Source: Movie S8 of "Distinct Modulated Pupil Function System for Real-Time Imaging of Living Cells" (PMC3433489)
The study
The authors build a detection-side optical system for a fluorescence microscope that changes the pupil function with liquid crystal mirror arrays, and test what it does to images of beads, fixed cells and living cells.

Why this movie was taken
It is the conventional-microscope recording in a high-speed test, to be set against a recording made with the new system. E-cadherin, a cell adhesion protein, is labelled at the cell surface with an anti-E-cadherin antibody and then quantum dots on a secondary antibody (emission peak 605 nm), so bright spots report labelled E-cadherin on the cell membrane. The cell line is not stated for this experiment; E-cadherin-expressing mouse fibroblasts (L cells) are used elsewhere in the paper. Single greyscale view, filmed at 25°C. Exposure 1.942 ms, 500 frames per second (2 ms per frame); 300 frames, so about 0.6 s if no frames were skipped. Pixel size 65.2 nm, giving a field of about 7.2 by 3.5 µm. No clock or scale bar is visible in the frames supplied.

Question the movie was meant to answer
At 2 ms per frame, what do the labelled spots on the membrane do over time, and how well can individual spots be told apart with a conventional microscope?

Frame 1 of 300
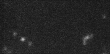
E-cadherin is a transmembrane adhesion protein: its outer domains bind cadherins on neighbouring cells, while its tail links through catenins to actin. Here a primary antibody and a quantum-dot secondary mark E-cadherin on a living cell's surface, so each spot reports labelled protein, and the unlabelled remainder stays invisible. In other cells, cadherins alternate between slow diffusion, confinement by the actin-based membrane skeleton, and near-immobility when clustered or tethered. Steps over 2 ms should therefore be only tens of nanometres, and 0.6 s probably allows a few hundred at most. Quantum dots also blink, so a vanishing spot need not mean that protein has left the membrane. Bivalent antibodies may themselves crosslink cadherins.

At the start, labelled E-cadherin is sparse and unevenly distributed. Three separate spots lie in a row roughly 0.6 µm apart, the middle one much brighter, which could mean several dots, a dot emitting for more of the exposure, or better focus. Across the field, a bent patch about 0.8 µm long probably holds several labelled molecules too close together to separate with conventional optics. Fainter spots lie near the field's edges. The dark membrane between them may still carry unlabelled or momentarily dark E-cadherin. One frame cannot show mobility; the following frames will test it.

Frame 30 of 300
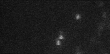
Labelled E-cadherin holds its place while its quantum dots switch on and off. For about 50 ms the spots stay put, within what conventional optics can resolve. The spot near the lower edge brightens, vanishes and returns at the same site, and the outer members of the row of three fade, one reappearing in place. That favours blinking over diffusion or internalisation. The cadherin is probably confined or tethered, though small steps would be hidden.

A diffuse patch about 1 µm wide behaves quite differently: between frames 9 and 12 it travels some 1.7 µm and fades. It is probably an unbound dot or labelled debris drifting in the medium above focus, and it shows that these exposures can catch an emitter that is free to move.

The bent patch changes shape without travelling; by frame 26 its lobes have brightened and dimmed in turn, as expected if several fixed dots blink independently.

From frame 26 to 30 the patch and the spot beyond it slide 1.7 µm the same way, keeping their spacing, in steps of about 0.26, 0.6, 0.6 and 0.26 µm, and the row leaves the field. Such a smooth rise and fall in speed indicates a moving sample, not cadherin transport.

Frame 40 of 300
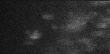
Labelled E-cadherin keeps its arrangement while the whole field is carried sideways a second time, so the transport is not the protein's own. Until about frame 35 the quantum dots still blink in place. A spot lights up beyond the bent patch and holds for several frames, while the patch's lowest member dims and then returns by frame 37. That supports several independent dots on confined or tethered cadherin.

Separated spots and patch creep only about 0.1 µm by frame 35, as the first slide dies away. They then accelerate together again and cover nearly 2 µm by frame 40. The final speed, near 300 µm/s if no frames were skipped, is far beyond cell migration or membrane flow. Two slides with the same direction and similar speed point to the stage or sample moving.

Motion smear and defocus stretch and swell the spots, hiding individual cadherins. The broad haze entering alongside is probably labelled E-cadherin on membrane at another height, not a new cluster.

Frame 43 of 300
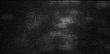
E-cadherin is still being carried passively with the whole sample. Separated spots, the haze and the denser patches move together by about 0.8, then 1.0, then 0.9 µm per frame, near 450 µm/s if no frames were skipped. The earlier acceleration has levelled off, as expected of a stage or sample sliding. The bent patch has left the field by frame 43.

The new stretch of membrane carries more labelled E-cadherin, unevenly grouped. The first haze dims as it crosses, while the patch behind it brightens and becomes more structured by frame 43. Both keep roughly the same spacing, so focus probably changed as the sample moved; cadherin assembling or dispersing within 6 ms is unlikely, though blinking could contribute. Beyond them lies a sparsely labelled region, either cadherin-poor membrane or a place where the surface leaves focus.

Each exposure fills nearly the whole frame interval, so transport smears a spot by almost 1 µm, masking any diffusion and preventing counts of individual cadherins.

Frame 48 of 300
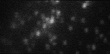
Labelled E-cadherin comes to rest with the sample, and this membrane turns out to carry many separate sites. The whole pattern slows together: steps shrink from roughly 0.5–0.7 µm to 0.2–0.3, then about 0.1, and only a few hundredths of a micrometre by frame 48. That smooth braking supports a stage or sample settling, not cadherin transport.

Once smear falls, the patches break into a dense, irregular band of overlapping spots flanked by isolated ones. The region I called sparse and possibly cadherin-poor also holds many spots, so smear had diluted their light. Haze remains on the opposite side, probably from membrane out of focus.

Relative to their neighbours, the spots keep position while brightness flickers. One isolated spot dims at frame 46 and returns by 47, and another lights up at 48, consistent with blinking on confined or slow cadherin. Isolated sites are now distinguishable, but the band's cadherins still merge, leaving it unclear whether they are truly clustered.

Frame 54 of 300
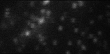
E-cadherin holds its place in the membrane while its quantum dots blink. The sample rests for about 6 ms, then slides again by about 0.2 µm per frame, roughly 100 µm/s, so the stop I described was only a pause. By frame 54 the pattern has moved about 0.7 µm together, again passive transport.

Relative to neighbours, individual sites persist. One isolated spot beside the dense band fades at frame 50, is almost dark until 53, and returns at 54 within about 50 nm of its former place. Two nearby spots also dim and recover. Over 12 ms this rules out fast, free diffusion, but slow diffusion and tethering both fit.

The band dims at frame 50, shrinks to one main bright spot by 52–53, then regains a lower member by 54. Several blinking dots on nearly fixed cadherin probably explain this better than cadherins assembling and dispersing within milliseconds, though renewed smear contributes.

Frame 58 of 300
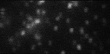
E-cadherin rides passively as the sample brakes again, while its quantum dots blink in place. The whole pattern's steps shrink from about 0.12 to 0.04 µm per frame, and the reduced smear helps separate neighbouring sites.

The clearest evidence comes at frame 56. Two isolated spots about 1 µm apart go almost dark, then return by 57 with their spacing unchanged to within roughly 50 nm. In that same frame another site, dark before, lights up nearby. Opposite changes argue against a focus or illumination shift and favour independent blinking on cadherin that is slow or tethered; 8 ms is too short to tell which. Near-complete loss suggests that such spots carry one or very few dots.

In the dense band, a lower member brightens at 56 and the upper one at 57–58, leaving a linked chain. Different fixed dots probably take turns emitting, though whether their cadherins are physically clustered remains unresolved.

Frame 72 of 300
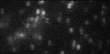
E-cadherin mostly holds station on the membrane while the sample is now nearly at rest: isolated sites drift together by only about 20–40 nm over 28 ms, so blinking can be read almost free of smear. Two adjacent sites near the band take turns, one dimming at frame 63 and the other at 67, and by 72 both are bright in their old places. Another site is lit until 63 and dark in the later frames shown, probably a longer dark state rather than cadherin loss.

One site beside the band behaves differently. Its peak shifts progressively by about 0.15 µm relative to its neighbours. Cadherin diffusing at roughly 0.2 µm²/s could do this, but a second emitter lights beside it by 65, so a handover between neighbouring dots fits too.

The band dwindles to one upper patch at 67, then separates into several members by 72. This supports several independently blinking dots, though it does not show whether their cadherins are physically linked.

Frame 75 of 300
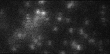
E-cadherin stays in place at most isolated sites while the dense band loses its resolved structure. A site dark at frame 72 lights up beside the band at 73 and stays within about 50 nm through 75. Another nearby sharpens and brightens at 75 as several others fade. These unequal changes again fit independent quantum-dot blinking on slow or tethered cadherin.

In the band, separate members give way to a grainy haze, about 0.9 µm across at frame 74 and roughly 1.5 µm by 75. Membrane cadherin could not disperse that far in 4 ms: spreading so quickly would require diffusion far faster than the fractions of a µm²/s typical of membrane proteins. More probably, a dot on membrane at another height switched on, or this part of the surface left focus; an unbound dot drifting above the cell is also possible. Several isolated spots remain compact, so a uniform focus shift alone explains it poorly. The haze therefore says nothing about whether the band's cadherins are physically linked.

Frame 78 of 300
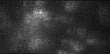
E-cadherin probably stays where it was while the membrane carrying it leaves focus, so this is not protein spreading or being lost. Over 6 ms, sites across the field swell and dim together: isolated spots about 0.3 µm wide become faint discs of roughly 0.6–0.8 µm, centred near their old positions, and several fade into the background. Blinking would dim a dot without widening it, and diffusion would not enlarge so many separate sites at once. An axial shift of the sample or objective is likelier, perhaps part of the same instability that slid the field earlier; cell-driven membrane movement is normally far slower.

The sites do not blur in step. The band hazed first, while two compact sites away from it spread mainly by frame 77, so the membrane is probably tilted or uneven. This corrects my doubt about focus at frame 75: a focus shift across a non-flat surface explains that haze well. Until focus returns, neither blinking nor cadherin mobility can be read reliably.

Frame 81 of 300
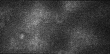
E-cadherin at the previously sharp sites probably stays put as its membrane moves further out of focus. Over these 6 ms, three faint discs merge into one haze roughly 1.5 µm across, another disc widens to almost 1 µm around much the same centre, and the band loses most of its remaining structure. So many separate sites broadening together with little sideways shift still fits axial displacement, not cadherin dispersing or leaving the surface.

One site does the opposite. A faint patch about 0.5 µm wide at frame 79 tightens to about 0.3 µm by 80–81, staying within roughly 50 nm. It is probably labelled E-cadherin on membrane at another height, such as a fold or the cell's other face, now entering the focal plane. A dot switching on could explain its brightening, but not its narrowing, though the signal is noisy. An internalised or debris-bound dot remains possible. At the other sites, neither blinking nor mobility is readable.

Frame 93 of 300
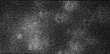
E-cadherin at the original sites probably held position through a brief axial excursion of its membrane. The haze stays diffuse until about frame 91, then discs roughly 0.8 µm across re-form near former sites by 93. Dispersed protein would not regather within milliseconds, so partial return of focus supports defocus over spreading.

Meanwhile, several small sites emerge within or beside the haze between frames 85 and 89, then blur or fade by 91–93, as the discs return. Blinking may contribute, but this exchange strengthens the idea that labelled E-cadherin lies on membrane at more than one height.

The compact site that sharpened earlier brightens by 85, then dims slightly by 93. It shifts about 0.15 µm one way over 24 ms while other small sites move less. Cadherin diffusing near 0.2–0.3 µm²/s could do this, but a handover between neighbouring dots, or uneven membrane movement, fits too; one track cannot decide.

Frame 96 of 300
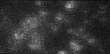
E-cadherin at the original sites reappears in place as its membrane returns toward focus. Over 6 ms one disc narrows from about 0.9 to 0.6 µm around nearly the same centre, its neighbour tightens too, and faint separate sites emerge from the dark region by frame 96. Such coordinated recovery fits axial movement of the sample, not dispersed cadherin reassembling. A ring in the first disc at frame 95 is probably defocused light, not a ring of cadherin.

The site that stayed compact during the blur does the reverse: about 0.35 µm wide at frame 93, it spreads to roughly 0.6 µm with two peaks by 96. This opposite response strongly supports labelled protein at another height. The twin peaks could be two dots or a defocus pattern, so its earlier 0.15 µm shift is weaker evidence for diffusion.

The large haze only splits into two patches, consistent with tilted or layered membrane still partly out of focus.

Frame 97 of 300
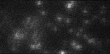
E-cadherin at the original sites stays in place as its membrane comes further into focus. In this single 2 ms step, several blurred discs shrink to spots about 0.3 µm wide, near their former centres. Faint sites in the dark region separate, and the disc near the lower edge resolves into two peaks about 0.4 µm apart. Cadherins could not gather at so many sites at once, so this supports axial recovery, although individual dots switching on may add some brightness.

The twin-peaked site in the haze instead broadens into a dim disc of about 0.7 µm, again as expected for labelled protein at another height.

The larger haze above it behaves differently: it fades without condensing into a bright spot, leaving only a weak, small feature. Refocusing alone should concentrate its light, so one or more dots there probably went dark, or that membrane moved further from focus. It need not mean cadherin loss.

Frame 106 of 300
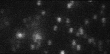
E-cadherin stays in place at most isolated sites, and with the membrane back in focus, its blinking can be read again. Over 18 ms these sites hold position within roughly 50 nm while changing brightness independently. One near the upper edge is dark at frame 100 and back by 101; another, near the lower edge, almost disappears at 101–103 and returns by 105. Slow or tethered cadherin carrying blinking dots fits best. Many spots are elongated along the same axis, so paired lobes probably reflect optics or vibration rather than cadherin pairs.

Inside the haze, two compact sites about 0.6 µm apart emerge from frame 98, are clear by 100, and fade by 105–106. This refines my frame 97 note: that haze could produce sharp spots after all, so darkened dots may explain part of its fading.

Two neighbouring discs brighten from 103 to 106, one developing a strong central peak, yet remain roughly 0.5–0.7 µm wide beside sharp sites. Dots switching on at another membrane height are likelier than cadherin gathering there.

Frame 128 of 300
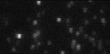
E-cadherin at most isolated sites stays confined, tethered or very slow, while the membrane around the old dense band loses light. Several compact sites remain within roughly 50 nm over 44 ms, implying effective mobility near or below 0.02 µm²/s for that protein. Brightness still varies independently: a site near the upper edge dims at frame 113, recovers by 117, dims again at 124 and is bright at 128. Blinking in place explains this better than cadherin leaving and returning.

One faint site beside the brightest one is an exception. It travels about 0.14 µm from frame 114 to 128 as a single compact spot, so it may carry mobile cadherin, although nearby dots taking turns could imitate that.

The bright disc narrows from about 0.6 to 0.35 µm around much the same centre, and its neighbour separates into lobes. Sites elsewhere stay sharp, so a local height change is likelier than cadherin condensing. Refocusing alone should conserve light, however, and over the old band the signal relative to background falls by nearly half while several sites there fade without blurring. Dots on that membrane are therefore probably going dark, through long dark states, bleaching or loss.

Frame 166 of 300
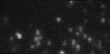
E-cadherin at most isolated sites remains tethered, tightly confined or very slow, while the old dense band's membrane becomes almost free of visible label. Several sites end within roughly 50 nm of where they began 76 ms earlier, lowering the effective mobility limit to about 0.01 µm²/s for that protein. The compact central site nearly vanishes at frame 160 and returns in place by 166.

Across the old band the remaining sites go dark one after another, and its signal over background falls by more than half. A site at the upper edge, lit through 147, is dark at 153, 160 and 166. The sites stay compact as they fade, which argues against defocus; long dark states, bleaching, loss of label or weaker illumination there all remain possible.

One faint site beside the brightest one moves about 0.19 µm between frames 128 and 155 without broadening, while its equally dim neighbour holds still. Diffusion inside a small patch of membrane fits better than two dots trading brightness, which should widen the spot midway.

The brightest site shows a second lobe about 0.25 µm away by 166, probably a second labelled cadherin or group. The cluster that replaced the neighbouring haze resolves into about four sites; close spacing still does not prove physical clustering.

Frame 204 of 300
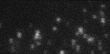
E-cadherin at most isolated sites stays tethered, tightly confined or very slow, while its quantum dots blink. The central site dims at frame 185, peaks at 198 and still ends within roughly 50 nm of its starting place after 76 ms. A site below it appears at 172 and persists near one point through 204. Elsewhere, one of two adjacent sites is dark at 179 and returns in place by 198. Where the old dense band lay, the membrane stays almost dark.

The faint neighbour of the brightest site again moves. It nearly disappears at frames 179–180, is lit again by 181, and shifts about 0.18 µm from 181 to 184 through intermediate positions, then mostly holds its new place through 204. Its width barely changes on the way, so a cadherin hop between confined patches now seems likelier than handover to a second dot, though handover is not excluded. Elsewhere, E-cadherin at the free cell surface is partly trapped in corrals formed by the cortical cytoskeleton [PMC4728362].

The brightest site loses its clear second lobe and dims, while the adjacent cluster lights up between its former members, merging their spots. Independently blinking emitters remain likelier than assembling cadherins, but conventional optics cannot count them here.

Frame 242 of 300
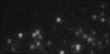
E-cadherin shows mixed behaviour here: most labelled sites still act tethered or tightly confined, while one faint site changes place and the brightest one shifts ambiguously. The faint site beside the brightest moves on by about 0.13 µm between frames 204 and 223, then stays within roughly 50 nm to 242, as expected of cadherin that diffuses and is caught again. The brightest site, which lies next to the cluster of overlapping spots, drifts about 0.05 µm away from it by 223, then moves roughly 0.13 µm back by 242. The central site stays within about 50 nm, so whole-sample motion cannot explain either. The brightest spot's changing shape makes nearby dots trading brightness at least as likely as diffusion there.

Elsewhere, blinking persists. One site near the upper edge of the labelled region fades almost completely by 229 and returns in place by 242. The site below the central one dims gradually and is dark at 242, through a dark state, bleaching or loss.

The cluster shrinks mainly to one member at 217, then separates into three sites 0.2–0.3 µm apart, which supports several nearly fixed emitters taking turns.

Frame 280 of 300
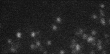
E-cadherin at most isolated sites remains tethered, tightly confined or very slow, and the central pair shows why dark periods should not be read as protein loss. The central site peaks at frame 248, is dark at 255 and is back the next frame, ending within roughly 50 nm of its starting place after 76 ms. The site below it, dark at 242, reappears faintly within a few milliseconds and is clear by 250. Both are often visible together, so one cadherin did not hop the 0.6 µm between them. The lower site's quick return favours a dark state over the bleaching or loss I left open.

That lower site then slips about 0.07 µm between frames 248 and 255, while the central one does not, and afterwards stays within about 20 nm. A short move of tethered cadherin or a handover to a close second dot would both fit.

The brightest isolated site beside the cluster shifts about 0.1 µm away from it by 280, but a shoulder shows on that side from 255 to 267. Two emitters trading brightness now seem likelier there than wandering cadherin.

In the cluster, the middle member is dark at 261, returns by 267 and nearly vanishes by 280, again consistent with blinking in place.

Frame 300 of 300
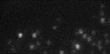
E-cadherin at most labelled sites ends the recording still tethered, tightly confined or very slow, while its quantum dots blink. The members of the central pair switch independently: only the lower site is seen at frames 283, 287 and 297, only the upper at 290, and both faintly at 293. Each returns within roughly 50 nm, again arguing against one cadherin hopping between them.

The brightest isolated site and the nearest member of the cluster beside it, about 0.9 µm apart, shift 0.07–0.1 µm the same way, mostly by 283–287, while the central lower site holds still. A local membrane movement or coincidental handovers between dots could explain this; independent diffusion seems less likely.

On the far side of the central pair, a chain of sites dwindles mainly to its upper member at 290, then shows three members 0.35–0.4 µm apart. Its lower member narrows as it dims by 300, probably because one of two close dots went dark. Conventional optics thus separates sites beyond about 0.25–0.3 µm, but leaves closer cadherins, and their physical clustering, unresolved.

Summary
E-cadherin links neighbouring cells through its outer domains and couples to actin through catenins. Here antibody-bound quantum dots report a labelled fraction of the surface protein. For the first 50 ms, sparse sites blinked in place. The whole pattern then slid together three times (frames 26–31, 36–47 and 51–58), reaching about 450 µm/s, far too fast for cell-driven transport, and brought new membrane into view. Between roughly 150 and 190 ms (frames 75–97), membrane left and regained focus, and most sharp sites returned near their former places. For the remaining 0.4 s, most sites stayed tethered, tightly confined or very slow while their dots blinked. Several at frame 128 still lie within about 50 nm at frame 300, suggesting mobility near or below 0.002 µm²/s, provided the same molecules were labelled throughout. One faint site did move, wandering within a patch roughly 0.2–0.25 µm across. Meanwhile the dense band of frames 48–75 went dark by about frame 165 and did not return. I saw no convincing cadherin assembly, internalisation or long-range diffusion.

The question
The movie answers partly. Labelled spots mostly hold position and change brightness independently: frame-to-frame changes at nine bright sites were uncorrelated, which argues for blinking rather than flicker of the lamp or focus. Returns in place are clearest at frames 56–57, 101–105 and 255–256. Brightness appears to be rescaled from frame to frame, so only comparisons within a frame are safe. Isolated spots are about 0.2 µm wide and up to 0.3 µm long, and neighbours separate beyond about 0.25–0.3 µm (frames 242 and 300). Closer ones merge in the bent patch (frame 1) and dense band (frame 54), so molecules cannot be counted. Sliding and defocus (frames 75–96) obscure individuals. The companion recording with the new system shows another field that also slides as a whole, so it does not allow a spot-by-spot comparison.

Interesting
First, most tracked sites scatter by only 10–25 nm, while the faint mover (frames 114–223) spreads as expected for about 0.05 µm²/s and makes one 0.18 µm shift in 6 ms (181–184). This would fit anchored cadherin beside a molecule hopping between corrals. I am fairly confident of the contrast, but not of its cause: elsewhere the cytoplasmic tail slows E-cadherin [PMC4728362], antibodies may crosslink it, and dot labels alone slowed B-cell receptors 35-fold [PMC5595841]. Small-dye Fab labelling, actin disruption, a tailless cadherin and cadherin-negative cells would separate these; two-colour dots would exclude handover.

Second, label is lost regionally. Of 18 sites in the upper half of the field at frames 98–118, 5 remain near the end, against 20 of 23 in the lower half, and none of the 8 around the old band. The sites I measured faded without broadening, so simple defocus is unlikely. Long dark states, bleaching, shed label or uneven illumination remain possible. A longer recording with a membrane dye would test this.

Third, some sites sharpened while others blurred (frames 79–81), then reversed (93–97). Labelled protein probably lies at more than one height, on a fold, the opposite cell face or perhaps in vesicles. I am fairly confident about the heights, not the structure. Fast z-stacks with surface-signal quenching would test it.

